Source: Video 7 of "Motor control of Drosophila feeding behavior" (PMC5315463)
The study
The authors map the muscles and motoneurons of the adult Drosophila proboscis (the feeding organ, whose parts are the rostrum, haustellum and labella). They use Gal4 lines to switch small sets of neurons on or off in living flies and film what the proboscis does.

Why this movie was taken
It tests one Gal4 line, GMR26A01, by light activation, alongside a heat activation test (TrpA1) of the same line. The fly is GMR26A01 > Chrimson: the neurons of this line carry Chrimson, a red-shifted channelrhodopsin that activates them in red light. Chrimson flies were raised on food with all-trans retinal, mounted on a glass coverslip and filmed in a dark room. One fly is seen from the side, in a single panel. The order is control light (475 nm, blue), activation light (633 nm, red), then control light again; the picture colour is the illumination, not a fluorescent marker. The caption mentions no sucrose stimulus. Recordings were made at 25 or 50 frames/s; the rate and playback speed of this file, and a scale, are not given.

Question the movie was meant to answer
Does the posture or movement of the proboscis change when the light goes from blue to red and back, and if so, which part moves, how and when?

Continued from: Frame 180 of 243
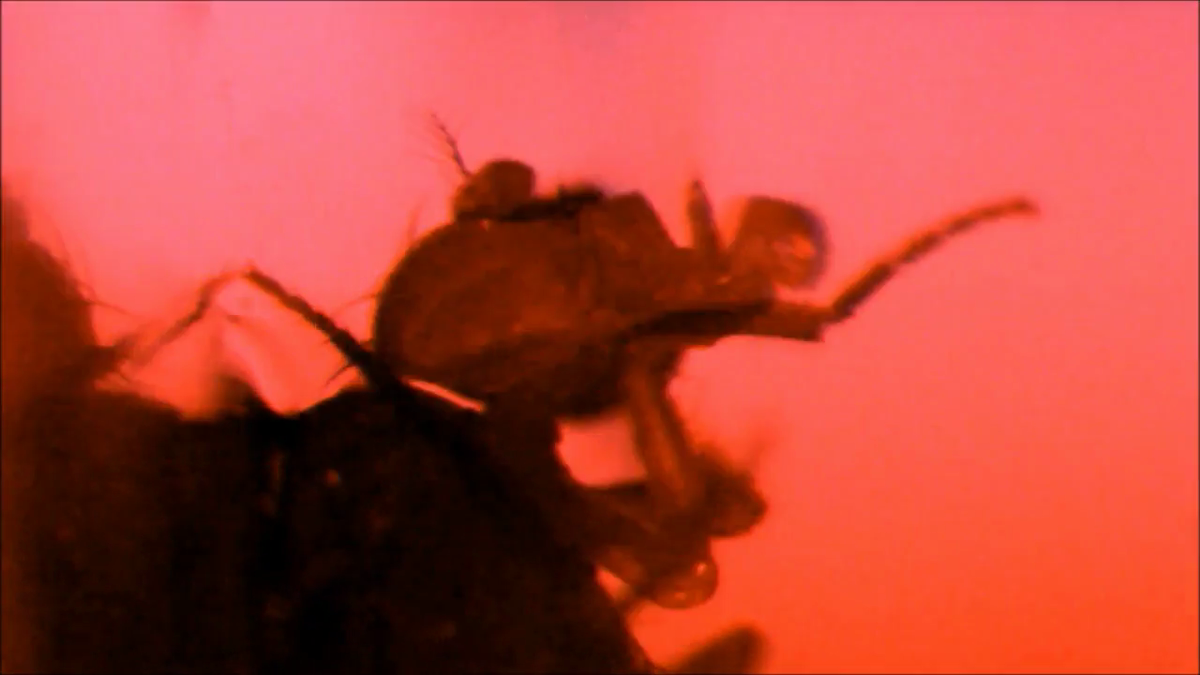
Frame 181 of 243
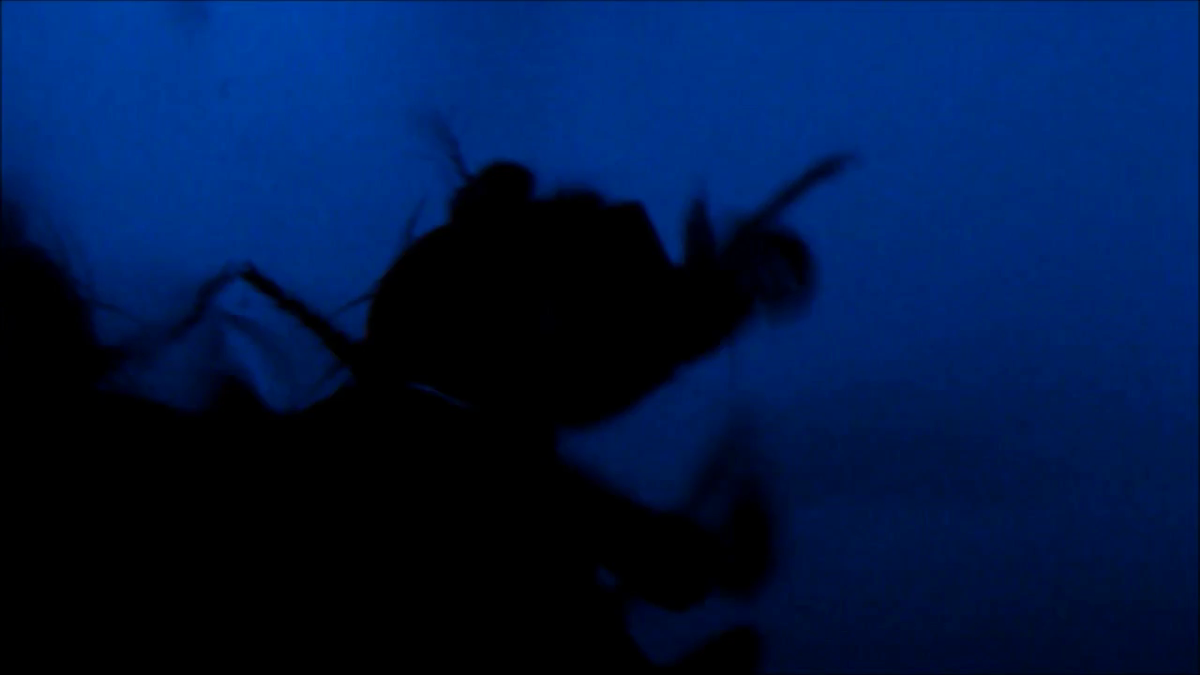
The fly still has its rostrum out in the first blue frame, so the protraction outlasts the red light at least briefly. That is expected, because in other preparations Chrimson takes tens of milliseconds or more to close, and muscle tension decays after that. Blue light may also drive the channel weakly. This frame is therefore an offset baseline, not evidence of persistent activity.

The labella sit slightly lower relative to the palp than just before, while the head barely moves. This could be an early easing of the distal proboscis. However, the foreleg tarsus that lay along the underside of the rostrum now projects upward from behind the labella, and the rostrum's lower outline is clear. Release from a leg push explains the small drop equally well, and the silhouette hides where that leg runs.

The other foreleg has dropped away from the head and its distal part is blurred, so leg activity continues across the switch. Retraction over the next frames would tie the extension to red light.

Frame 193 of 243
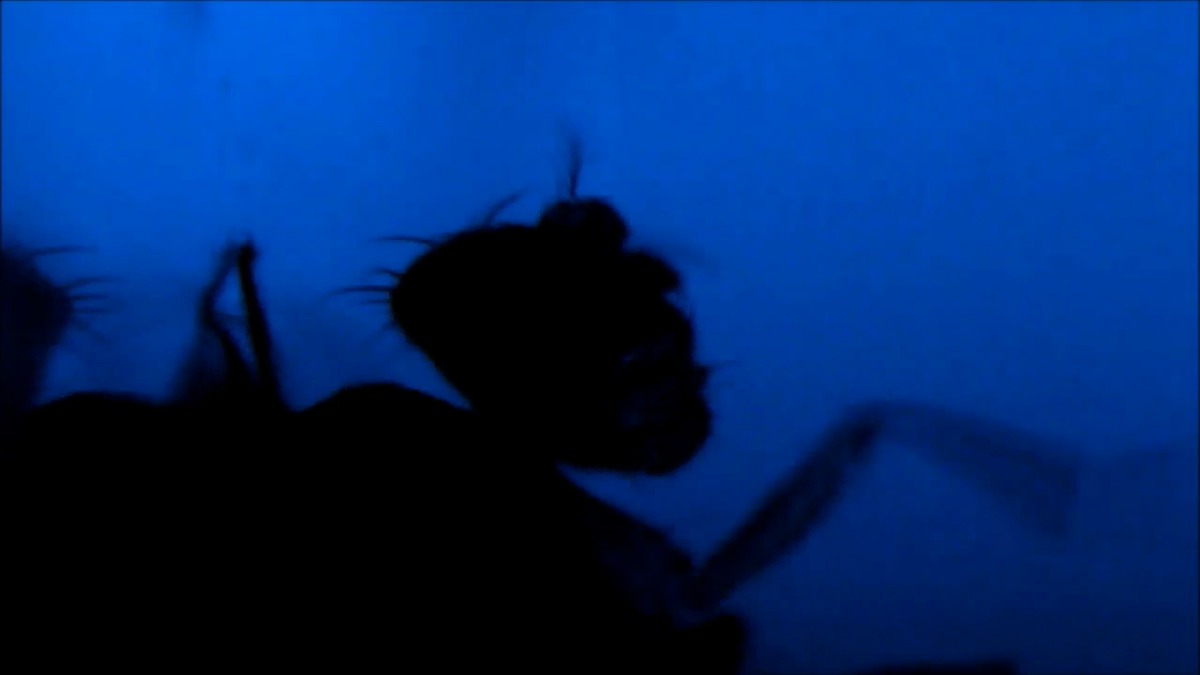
The fly withdraws its proboscis once red light is gone, as expected if Chrimson-driven activity in GMR26A01 neurons was sustaining rostrum protraction. The first change is distal: the labella drop away from the palp while palp and rostrum are still out. A tarsus stands between palp and labella at that moment, so a leg push competes with easing muscle tension. Within the next few frames the rostrum draws back quickly and the palp merges with the face. The labella then settle more slowly against the lower front of the head. The short lag fits channel closure and muscle relaxation; whether retractor muscles actively pull the rostrum in or it recoils passively cannot be told.

The head also tips forward by about 30 degrees, reopening the gap to the thorax, so part of the labella's descent is neck movement. More than half of that tilt comes after the palp has gone in, so retraction is not produced by the head movement. The limb at the back of the head moves off as the tilt begins and may have been holding the head back. A foreleg later crosses in front of the labella and could press them inward, but most retraction came first, and they stay in after it swings away.

The labella still form a rounded bulge, so folding may be incomplete. Reversal strengthens the link to red light, though one cycle cannot exclude coincidence.

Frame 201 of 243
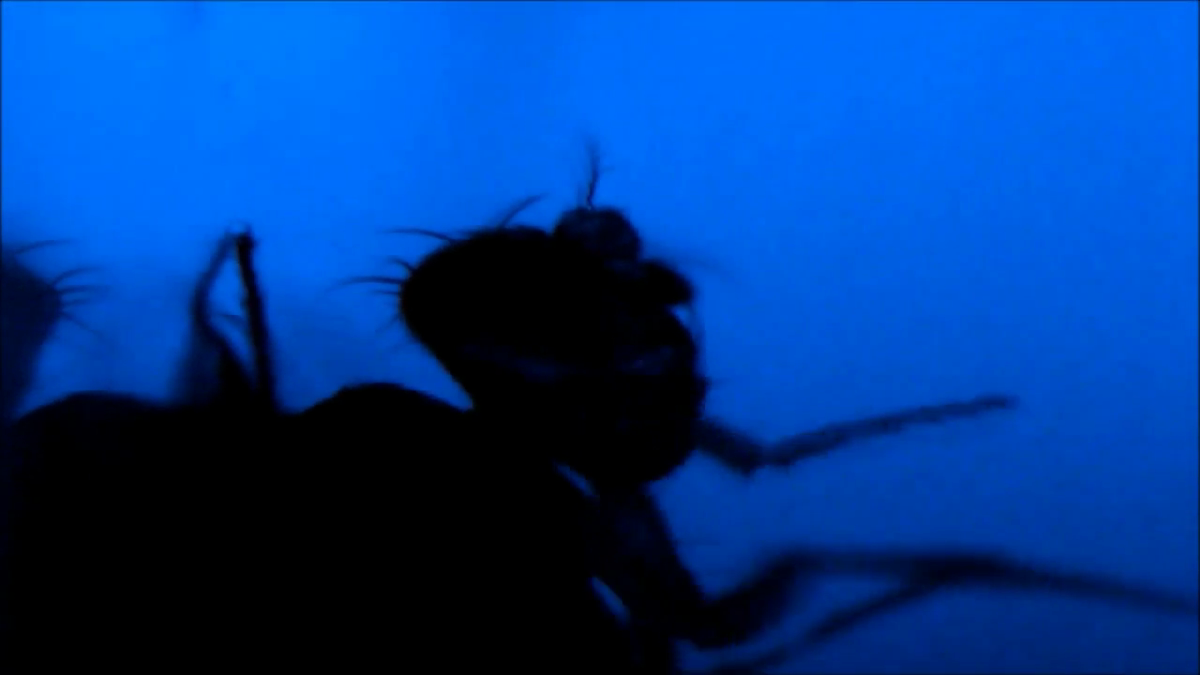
The fly keeps its proboscis withdrawn in blue light, so protraction has not restarted without red drive, while its forelegs go on moving vigorously. The palp and the step between rostrum and head stay hidden, and the labella remain a rounded bulge at the lower front of the head before legs cover part of it. This sustained retraction fits GMR26A01 neurons that are no longer driven strongly enough to recruit the rostrum protractors, even though Chrimson keeps some blue sensitivity.

The thin, jointed rod now projecting in front of the mouth is a foreleg, not a new extension. Its femur first lowers slightly, then swings up under the head, carrying the tibia and tarsus in front of the labella. The other foreleg sweeps forward below.

The raised leg could be pressing on the labella, and it hides whether they fold further. Leg movement in both lights again suggests thoracic motor activity that does not depend on red light.

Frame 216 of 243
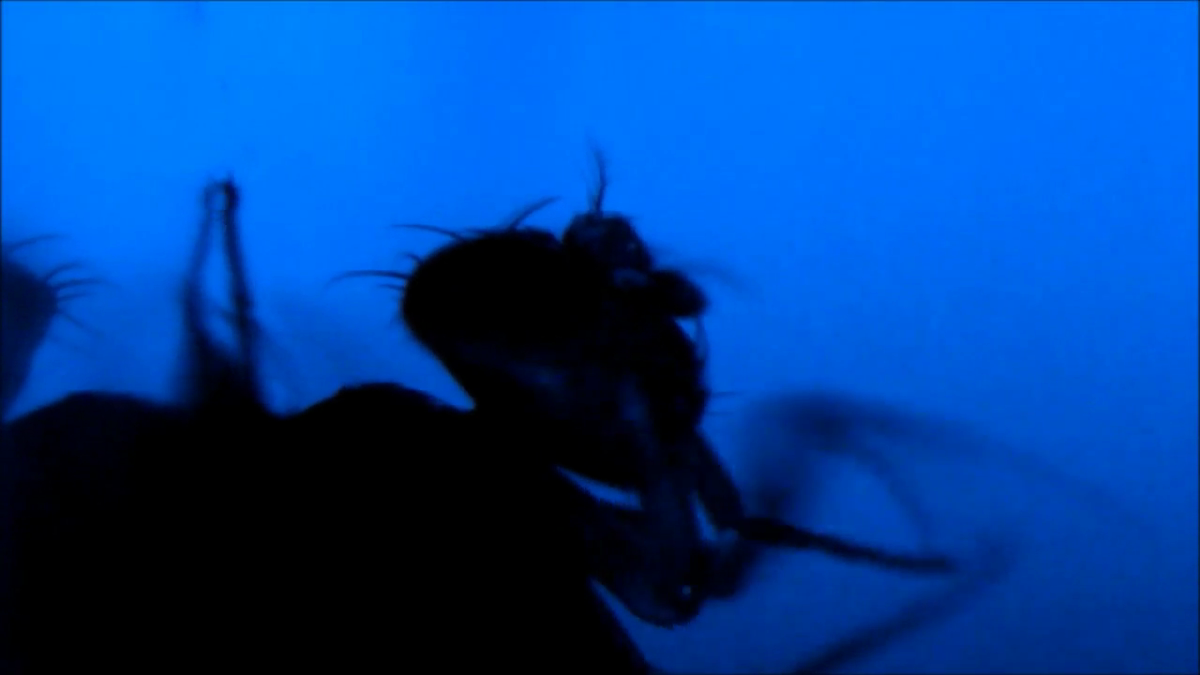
The fly keeps its proboscis withdrawn under blue light, and the mouthparts now show that no leg is holding them there. When both forelegs swing clear of the face, the lower head is a smooth, rounded outline with no palp, rostral step or projecting haustellum. The labellar bulge no longer stands out, so the labella have probably finished folding in while the raised leg hid them; the head has also tipped a few degrees further forward, which may flatten the outline a little. Retraction is probably the resting state the organ keeps when GMR26A01 neurons lack strong Chrimson drive, through resting retractor tone or passive recoil.

The near foreleg stretches far forward, bends down, then folds back up twice. By the end its femur lies over the lower face, its tibia doubles down in front and its tarsus points forward; the jointed line continues to the thorax, so this is not a new extension. The other foreleg sweeps fast enough to blur. Repeated passes over the face could be grooming or struggling; either way, vigorous leg motor activity is not re-extending the proboscis.

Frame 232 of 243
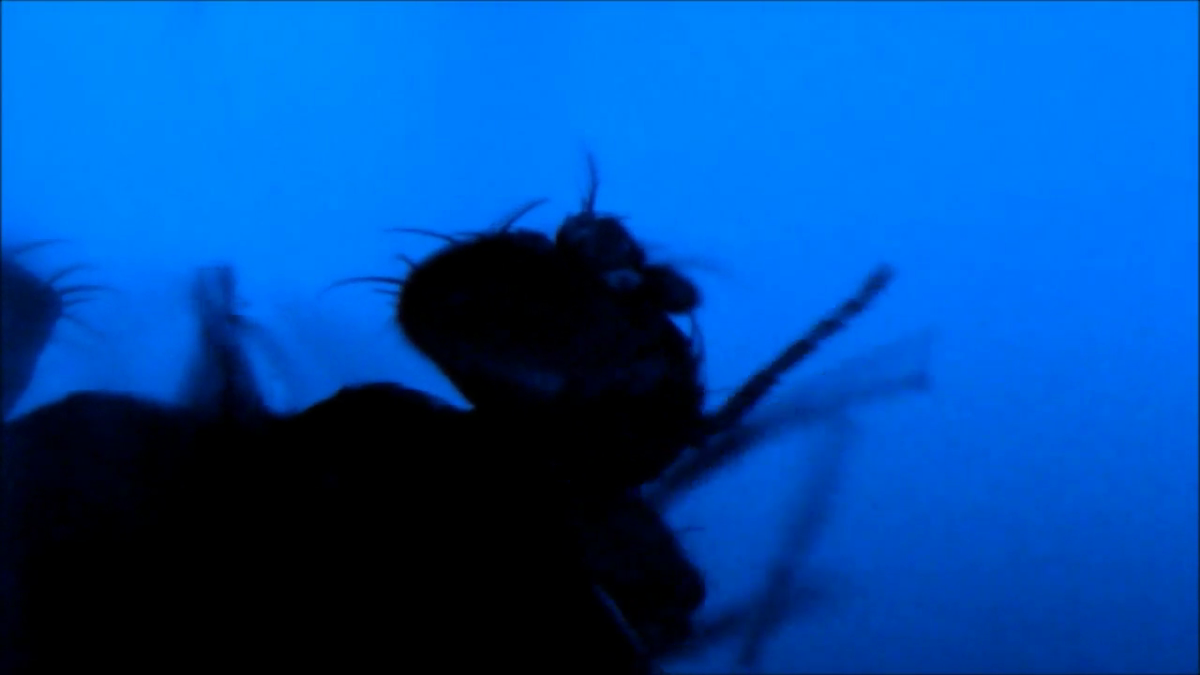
The fly's proboscis stays withdrawn in blue light even as a foreleg passes down over the face, so the rostrum protractors are probably still not recruited without strong Chrimson drive. The front of the head keeps its rounded outline, with no palp or rostral step emerging. Forelegs hide part of the lower margin by the end, so small labellar movements would be missed.

The leg folded over the lower face is first raised quickly, until its distal part projects forward at antennal level. It then works downward past the face to mouth level, its tip still pointing forward and up. The other foreleg lifts and briefly curls its tip. This ordered raise and downward sweep resembles the head-grooming strokes known in flies, tipping the balance toward grooming over struggling, although the silhouette cannot prove contact. Meanwhile, the bent limb over the thorax gradually lowers. Thoracic leg circuits thus remain active while the proboscis stays at rest.

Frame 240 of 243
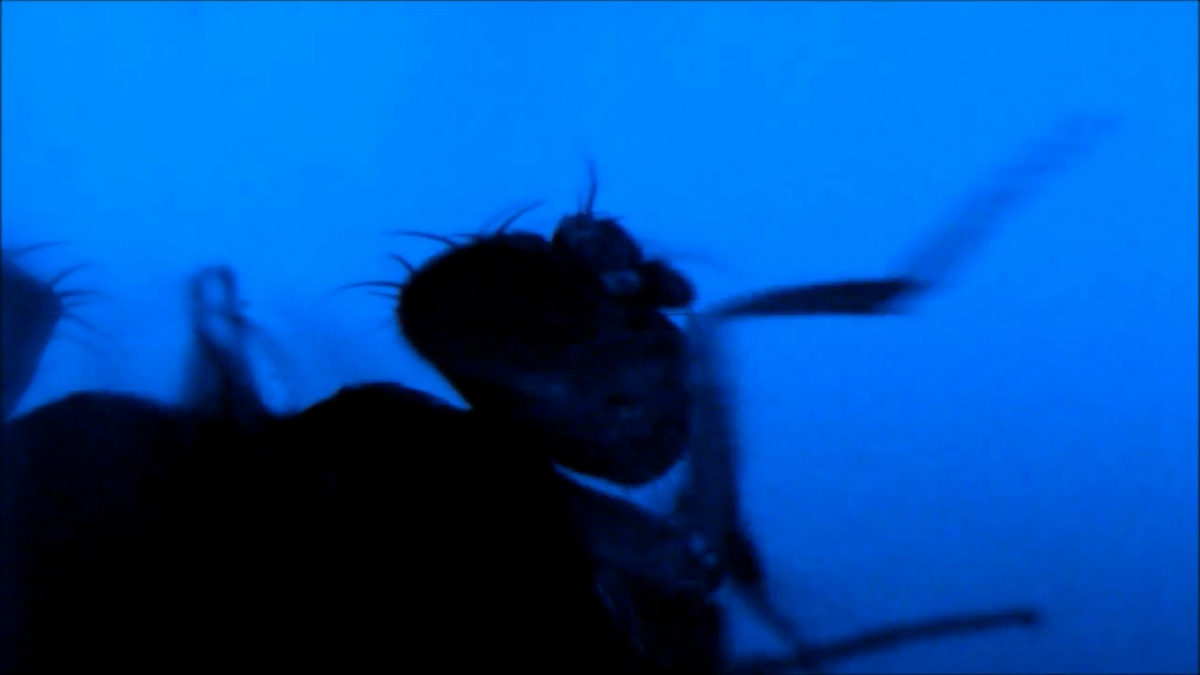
The fly's proboscis is still at rest after this second stretch of blue light, and now almost the whole lower head is visible. As the foreleg lifts away from the face, it uncovers a smooth, rounded margin with a clear gap beneath it and no palp, rostral step or haustellum. Small labellar movements could have been missed while the leg covered the mouth, but no protraction was hidden there. The rostrum protractors thus probably remain unrecruited without strong Chrimson drive.

The foreleg first rises quickly from mouth level to just below the antennae. Its femur then swings forward off the face, carrying the tibia out level and the tarsus up, while the other foreleg sweeps below. No downward stroke follows, so this neither proves nor excludes grooming.

The femur hinges at the tip of the thick segment under the head, which confirms that segment as the fore coxa and not part of the proboscis.

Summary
The fly's proboscis is a chain of muscle-driven joints, and from other work, motoneurons in the subesophageal zone position each joint. Here Chrimson lets red light drive the GMR26A01 neurons without taste. In blue light (frames 92–122) the proboscis stayed at rest while the forelegs moved vigorously, although the raised fore coxae sometimes hid the mouth. Red light arrived at frame 123. The lower face was closed to 129, bulged at 131, and by 134 the rostrum had swung out with the palp. The haustellum then opened part way, to about 40 degrees from the palp at 141 and about 46 by 158. The fly held this posture to 179, and with the distal part flexed up at 180, without retracting or pumping, probably because the rostrum protractors were under steady drive. Blue light returned at 181 with the rostrum still out. The labella dropped at 182, the rostrum withdrew by about 185–187, and the labella settled more slowly, still bulging at 193–197 and flush by 206. The proboscis stayed in to 240, while the forelegs kept moving.

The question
Yes, proboscis posture changes with the light. The rostrum protracts after a short lag in red, stays out, and retracts shortly after blue returns. Frames 129 and 134 bracket the extension, 179 shows the hold, and 181 to 187 the retraction; 92 and 240 show rest in both blue periods. The haustellum opens only partly, and labellar spreading is not evident.

The movie answers clearly for the rostrum, but only partly for the distal segments and for cause. It shows one fly, one cycle and no genetic or no-retinal control. The frame rate is unknown and many red frames are repeats, so lags cannot be given in seconds, and the step at 180 may hide a cut or the light already going off. Alone it cannot separate motoneurons from upstream circuits. The same study's heat activation of this line (Video 6) gives a similar posture, and its chaGal80 version (Video 9), expected to spare non-cholinergic cells such as motoneurons, still protracts in red light, which favours motoneurons.

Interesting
1. The rostrum is held out while the haustellum stays about 45–50 degrees from the palp, against nearly 90 in the study's sugar-evoked wild-type extension (Video 1). The line may recruit rostrum protractors without the haustellum extensor. In other work, activating the rostrum protractor's motoneuron (mn9) also extends the haustellum, while a separate extensor (mn4) moves the haustellum alone (PMC7316511), so the partial opening could simply be coupled to protraction. I am fairly sure of the posture, less of the cause. Test: remove the forelegs, measure both joint angles, and map which motoneurons express the line.

2. The head tips back about 17 degrees early in red light, starting before the mouth opens, then a further 6 degrees at 174, and forward about 30 degrees after red ends. GMR26A01 may include neck motoneurons, or neck and proboscis may be coupled. Yet more than half of the forward tilt follows rostrum retraction, a limb reaches the back of the head at 174 and leaves at 184, and in Video 6 the eye keeps its angle between the first cool sequence and the warm one. I am sure of the movement but not its cause. Test: repeat with legs removed, and with the head fixed to see whether extension persists.

3. The rostrum withdraws within a few frames, but the labella bulge until 197 and are flush only by 206. Joints may differ in relaxation or retractor drive. My confidence is low to moderate, because head tilt and crossing legs contribute. Test: film faster with legs removed, and silence the retractor motoneurons.

